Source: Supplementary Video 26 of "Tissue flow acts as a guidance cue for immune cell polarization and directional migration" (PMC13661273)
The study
The authors examine how EM cells, the first immune cells of Xenopus laevis embryos, move among ectodermal cells, using tissue explants, whole embryos and light-controlled contraction.

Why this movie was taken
It is the in vivo optogenetic test. Tissue with Ruby-LifeAct-labelled EM cells (filamentous actin) was grafted onto an embryo whose ectoderm expresses Opto-IP: 454-nm light is designed to bring mCherry-tagged p63DH to the plasma membrane, activating Rho and inducing contraction. The embryo, about stage 25-28, was gently flattened under a coverslip. Left: confocal image in inverted grey (signal dark); mCherry in the ectoderm and Ruby in EM cells share one red channel. Right: enlarged outline of the segmented EM cell; blue is retraction, orange to red is protrusion. A region next to the cell was illuminated from frame 2 onwards; its position is not marked in the two frames seen here. 13 frames, 0 to 180 s, about 15 s apart. Scale bar 25 µm (left).

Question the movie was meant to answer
What happens to the ectodermal cells, and to the shape and protrusions of the neighbouring EM cell, when the ectoderm beside it is photoactivated?

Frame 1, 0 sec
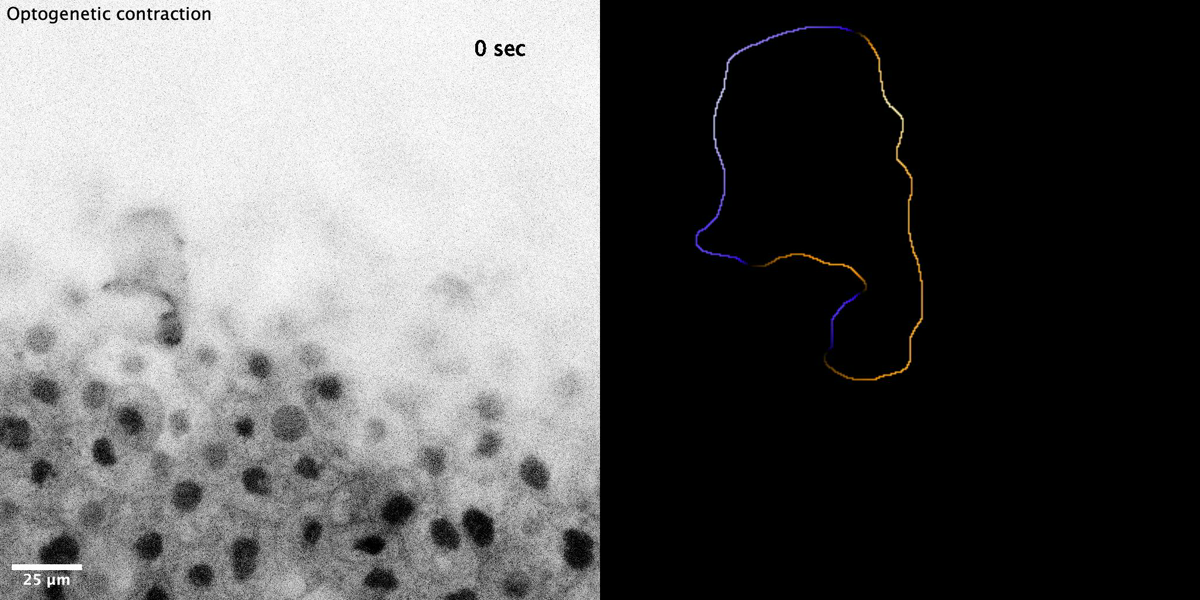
An embryonic myeloid (EM) cell, one of the embryo's first immune cells, lies against the ectoderm it must move through, and this frame is the baseline before light. Migrating cells of this kind generally advance by polymerising actin into protrusions while myosin contracts and retracts other edges; in confining tissue, they also depend on the space their neighbours leave. The experiment will make those neighbours contract: light should recruit p63DH to the ectodermal membrane, where it activates Rho and hence actomyosin, so any EM response should come through the tissue rather than through direct activation of the EM cell.

The EM cell is already polarised and irregular, about 50 µm long, with a broad, faint lobe narrowing into a bent extension that meets the ectoderm. F-actin appears concentrated along the concave edge and at the extension's tip, although mCherry shares this channel, so an overlapping ectodermal nucleus could add to the tip signal. A faint F-actin spot also marks the opposite flank. The outline scores one side as mostly retracting and that flank and the tip as protruding, but no earlier frame is shown, so the scoring must draw on other time points and cannot establish how the edges moved before light. In the ectoderm, mCherry is strongest in rounded bodies, probably nuclei, over a weaker cytoplasmic haze, with no clear membrane enrichment, as expected before recruitment.

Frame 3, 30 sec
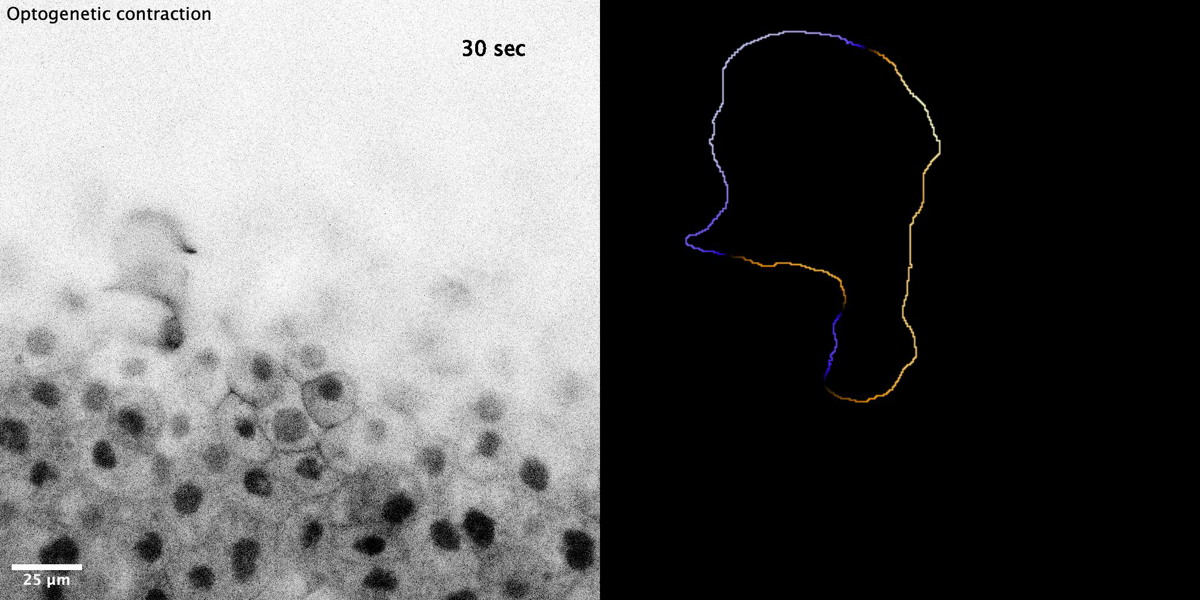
The ectoderm has responded to light at the molecular level: cells in the illuminated patch beside the EM cell now carry mCherry-p63DH at their membranes. Their boundaries first appear at 15 s, sharpen into clear rings by 30 s, and stay absent from cells farther away. p63DH should now be activating Rho there, but the force appears to lag, because the nuclei of these cells have shifted only about 1 µm and the cells have not clearly shrunk. Much of the mCherry also remains in nuclei, so recruitment is partial. The patch, drawn at 15 s as a circle about 100 µm across, already overlaps the EM cell's lower extension, so the EM cell is not wholly outside the light.

The EM cell keeps its polarity. On the flank facing the patch, a faint F-actin spot already present before light has become a dense, pointed protrusion, probably through local actin polymerisation. The extension's tip also advances about 3 µm along the ectoderm as its neck narrows slightly. The spot predates light, so this may be continuing activity rather than a response to neighbouring contraction, but the outward growth itself is seen only after light begins.

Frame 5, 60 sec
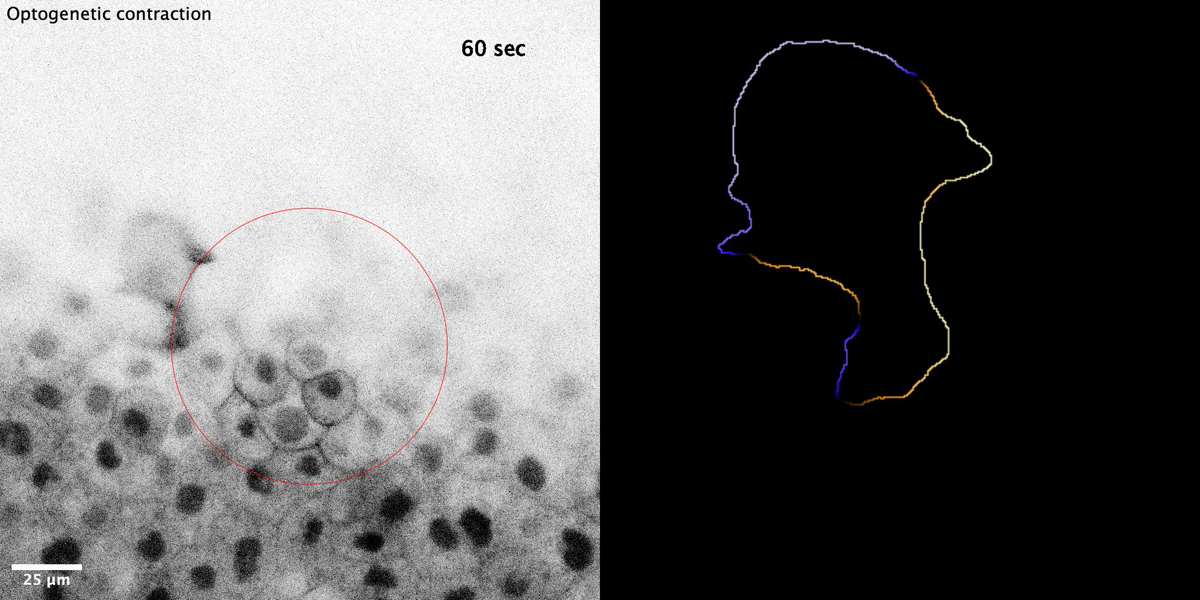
The activated ectoderm is pulling inward, and the EM cell is extending toward it. Nuclei on either side of the illuminated patch have each shifted inward by about 1 µm on average, up to 2 µm nearest the EM cell, starting by 45 s, and some below have moved up. This fits Rho-driven contraction, although individual cells have not clearly shrunk. More p63DH-labelled membranes are also visible, including around cells near the EM cell.

The EM cell's upper protrusion lengthens steadily by about 7 µm and begins to cross the edge of the drawn light region, while its F-actin spreads from a thin spike into a broader front, probably as branched polymerisation widens it. The lower extension nearly stops advancing along its old axis and broadens about 4-5 µm sideways toward the patch, mostly after 45 s. The opposite rear point retracts by about 4 µm, so the cell is shifting as well as stretching. Nearby ectodermal nuclei move 1.5-2 µm the same way, so tissue traction could carry part of this shift, but the edges move farther, suggesting active protrusion. Because the upper protrusion appeared before the wider tissue converged, contraction may reinforce it rather than initiate it.

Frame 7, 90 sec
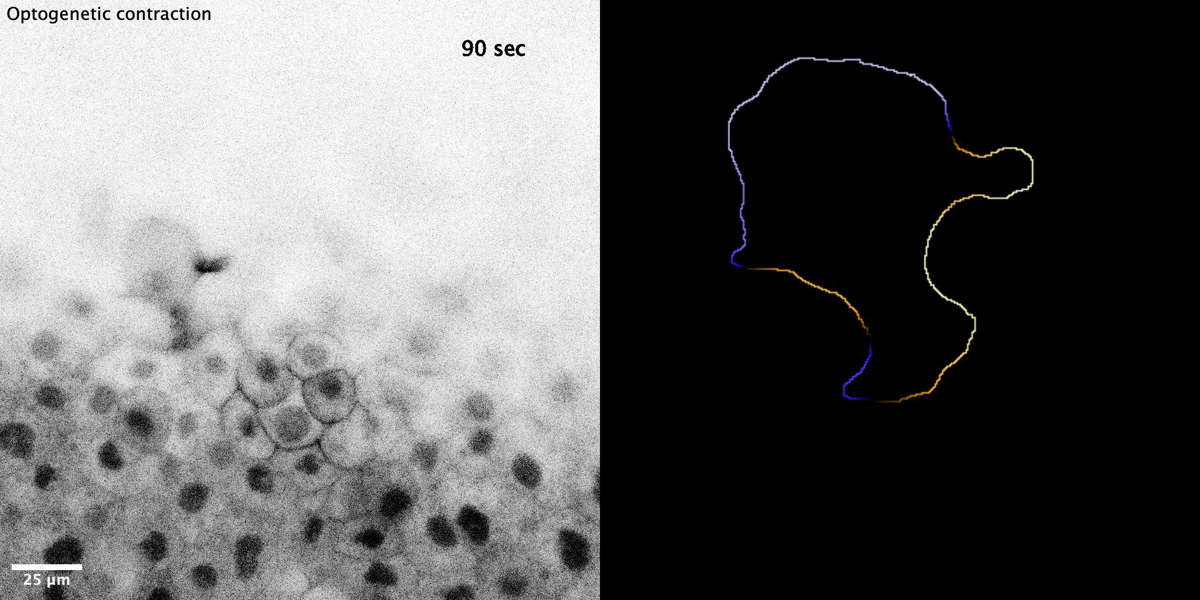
The contracting ectoderm is drawing in tissue beyond itself while the EM cell keeps reaching toward it on two fronts. Ectodermal nuclei on opposite sides, mostly outside the patch, each move inward by about 1-1.5 µm while central nuclei barely move. This opposed motion fits Rho-driven contraction better than drift, and p63DH continues to strengthen at the patch membranes.

The EM cell's upper protrusion advances steadily by about 6 µm, changing from a wedge into a blunt finger. Its F-actin becomes an elongated dense band, fainter toward the tip, so the earlier guess of a widening branched front now looks less secure; bundling or cortical contraction could also contribute. The lower extension bulges about 3.5 µm toward the patch, but the edge between the two hardly moves, perhaps blocked by an ectodermal cell.

The main body also follows: its top lowers about 2.5 µm, its shoulder moves forward and the rear point retracts nearly 2 µm. Nuclei next to the EM cell shift 1-1.5 µm in the same direction, so tissue pull could account for much of the rear's movement, but both protrusions outpace the nuclei, supporting active extension.

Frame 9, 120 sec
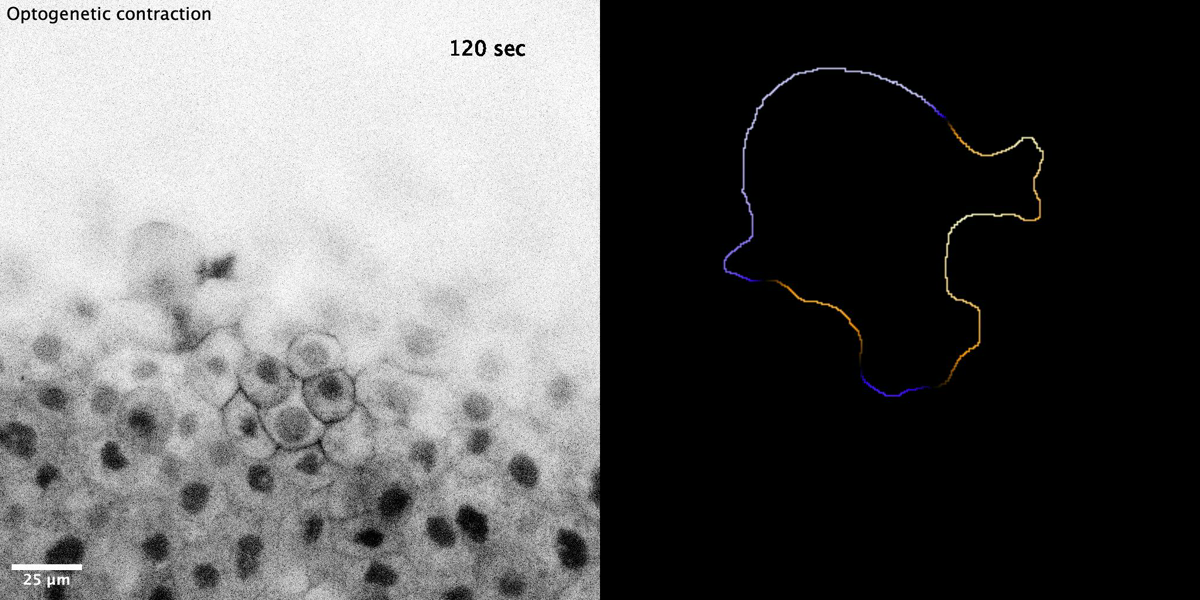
The EM cell now spreads its upper protrusion rather than lengthening it and draws its body up behind. The tip advances about 1.5 µm, mostly in the first 15 s, but widens steadily from about 7 to 11 µm, turning the finger into a notched fan. Its densest F-actin shifts from near the base to the distal part, which would fit branched polymerisation at the front, though filament density alone cannot exclude bundling or cortical contraction.

The edge between the two protrusions, which had seemed blocked, moves forward nearly 3 µm. The rear flank follows by about 2 µm, leaving a short tail, perhaps still attached. The lower extension's front gains about 1 µm, but its trailing corner retracts about 2.5 µm, narrowing it.

In the ectoderm, p63DH strengthens further at the patch membranes and sharpens along a cell touching the lower extension. Flanking nuclei each move inward by only about 0.7 µm, so the pull is slowing, and ectodermal movement alone cannot explain the EM cell's spreading.

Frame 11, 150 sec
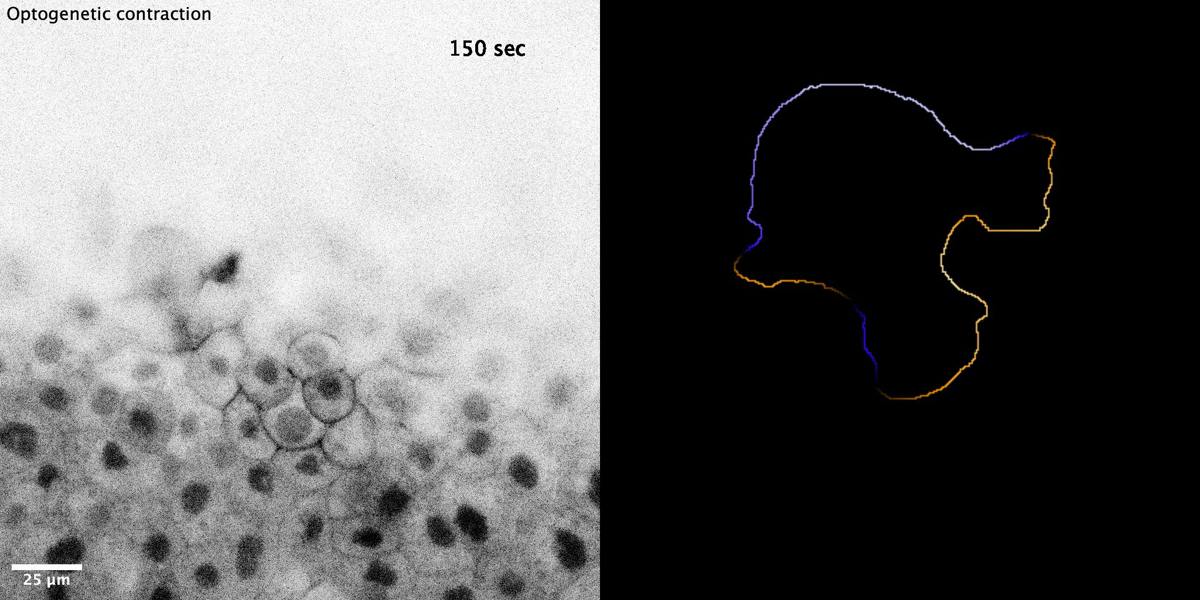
The EM cell keeps gathering F-actin at its front while its rear follows, though the ectodermal pull has almost stalled. In the upper protrusion, the two-part F-actin patch condenses into one dense distal wedge on a thin stalk, mostly by 135 s, while the front advances nearly 2 µm and widens slightly. This could reflect polymerisation at the front, though local actomyosin compaction could also concentrate the filaments.

The upper side of the body withdraws about 2 µm and the tail about 1 µm, so the cell shifts as well as spreads. The lower extension gains only about 1 µm, and the edge between the protrusions stops advancing.

Around the ectodermal cells, p63DH persists at membranes, but flanking nuclei move only about 0.3 µm each, so resistance may now balance contraction. The light region is drawn in the same place as before and now encloses most of the upper protrusion because the EM cell has grown into it. The EM cell should lack Opto-IP, but this movie alone cannot exclude a direct effect of light on it.

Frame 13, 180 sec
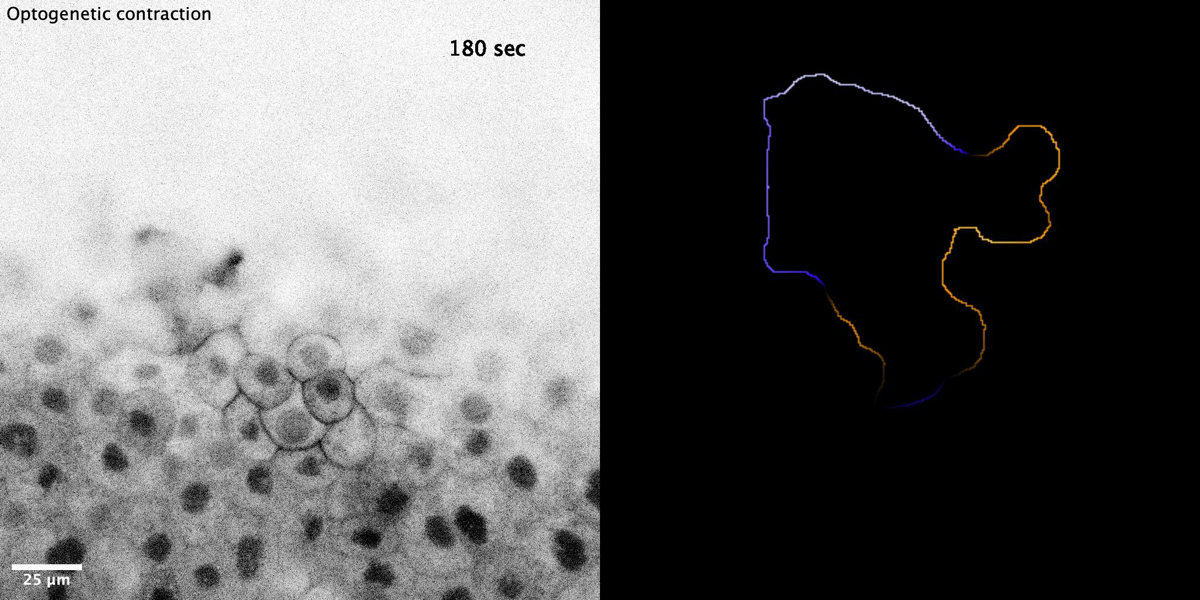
The EM cell loses its tail while its front divides rather than advances. The segmented tail, which looked possibly attached, withdraws by about 3-4 µm within the first 15 s, leaving a nearly straight rear edge that then barely moves. Such a quick loss would fit detachment followed by cortical recoil or myosin contraction, but the LifeAct signal there only dims and a faint trace remains, so thinning or a drop below the outline's detection is also possible.

The upper protrusion widens by about 2-3 µm and becomes two-lobed, with little gain in reach. Its F-actin wedge reshapes into a narrow band, densest toward the tip of the upper lobe and more diffuse at the base, probably because polymerisation now favours that lobe. A new F-actin patch appears faintly at the upper rear corner at 165 s and brightens by 180 s, where the edge bulges slightly; it could be contractile cortex or a small new protrusion.

Around the activated ectodermal cells, p63DH persists at membranes but nuclei scarcely move, so the late EM changes need no further tissue pull. The light patch therefore coincides with continued forward polarity, but cause remains unproven within this movie because an F-actin spot marked that flank before light and no earlier motion was recorded.

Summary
Light-recruited p63DH should activate Rho and actomyosin in the ectoderm, while the embryonic myeloid (EM) cell moves by actin-based protrusion and rear retraction. At 0 s the EM cell was already polarised. From 15 to 30 s, p63DH appeared at the membranes of illuminated ectodermal cells; it strengthened until about 135 s and then persisted. From about 45 s, nuclei on opposite sides of the patch moved inward, fastest until 90 s, by about 3.5 µm each or 7 µm in total. The pull slowed after 90 s and had nearly stalled by 150 s. Spacing in the patch fell by roughly 5-9%, while individual cells shrank at most slightly.

The EM cell turned a faint F-actin spot into a pointed protrusion by 30 s, extended it rapidly until 90 s, then widened it into a fan that became two-lobed by 180 s. Its lower extension bulged toward the patch, mainly from 45 to 90 s. The body and rear followed, and the segmented tail disappeared between 150 and 165 s. The cell's centre moved about 10 µm toward the patch while nuclei beside it moved 4-5 µm the same way, so the tissue could have carried up to about half of that shift. The upper protrusion's tip moved about 20 µm, so its extension is mainly active.

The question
The movie answers this partly. Illuminated ectodermal cells recruit p63DH (15-30 s onward) and contract modestly, shown by nuclei converging from 45 to 120 s rather than by clear cell shrinkage. The neighbouring EM cell builds an F-actin-rich protrusion into the illuminated region, broadens its lower extension toward it and retracts its opposite side (compare 0, 60, 90, 150 and 180 s). In the study's companion movie labelled as a control without optogenetic contraction (Supplementary Video 27), surrounding ectoderm shows no convergence and the EM cell's centre moves less than about 1 µm in 144 s, with no protrusion into the drawn region. That contrast supports a role for contraction. It does not settle cause: each condition here is one cell, the control does not state whether light was delivered, the F-actin spot preceded light, the protrusion sharpened before wide tissue movement, and the fixed light region overlapped the EM cell's lower extension from 15 s and its upper protrusion from about 60 s. The protrusion scoring at 0 s cannot show prior motion, because no earlier frame exists.

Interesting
1. F-actin fades from the EM cell's concave edge, mostly between 0 and 120 s, as it accumulates in the upper protrusion. The front may compete for a limited actin or regulator pool. Confidence is low to moderate, because focus could shift; volumetric LifeAct imaging with a membrane marker, and local Arp2/3 inhibition, would test it.

2. The EM cell keeps two fronts, yet the edge between them lags and only the upper one gains a very dense F-actin band. An ectodermal cell may obstruct that edge, or the fronts may use different machinery. The shape is clear but its cause is a guess; imaging all ectodermal membranes and altering cell spacing would help.

3. The outlined tail withdraws 3-4 µm within 15 s, as F-actin begins to gather at the upper rear corner (165-180 s). Adhesion release followed by cortical contraction is plausible, but the tail's LifeAct signal only dims, so part of the loss may be thinning or a detection limit. Confidence is moderate in the retraction and low in the mechanism; a membrane marker with faster imaging of myosin and adhesion reporters, plus myosin inhibition in EM cells alone, would test it.

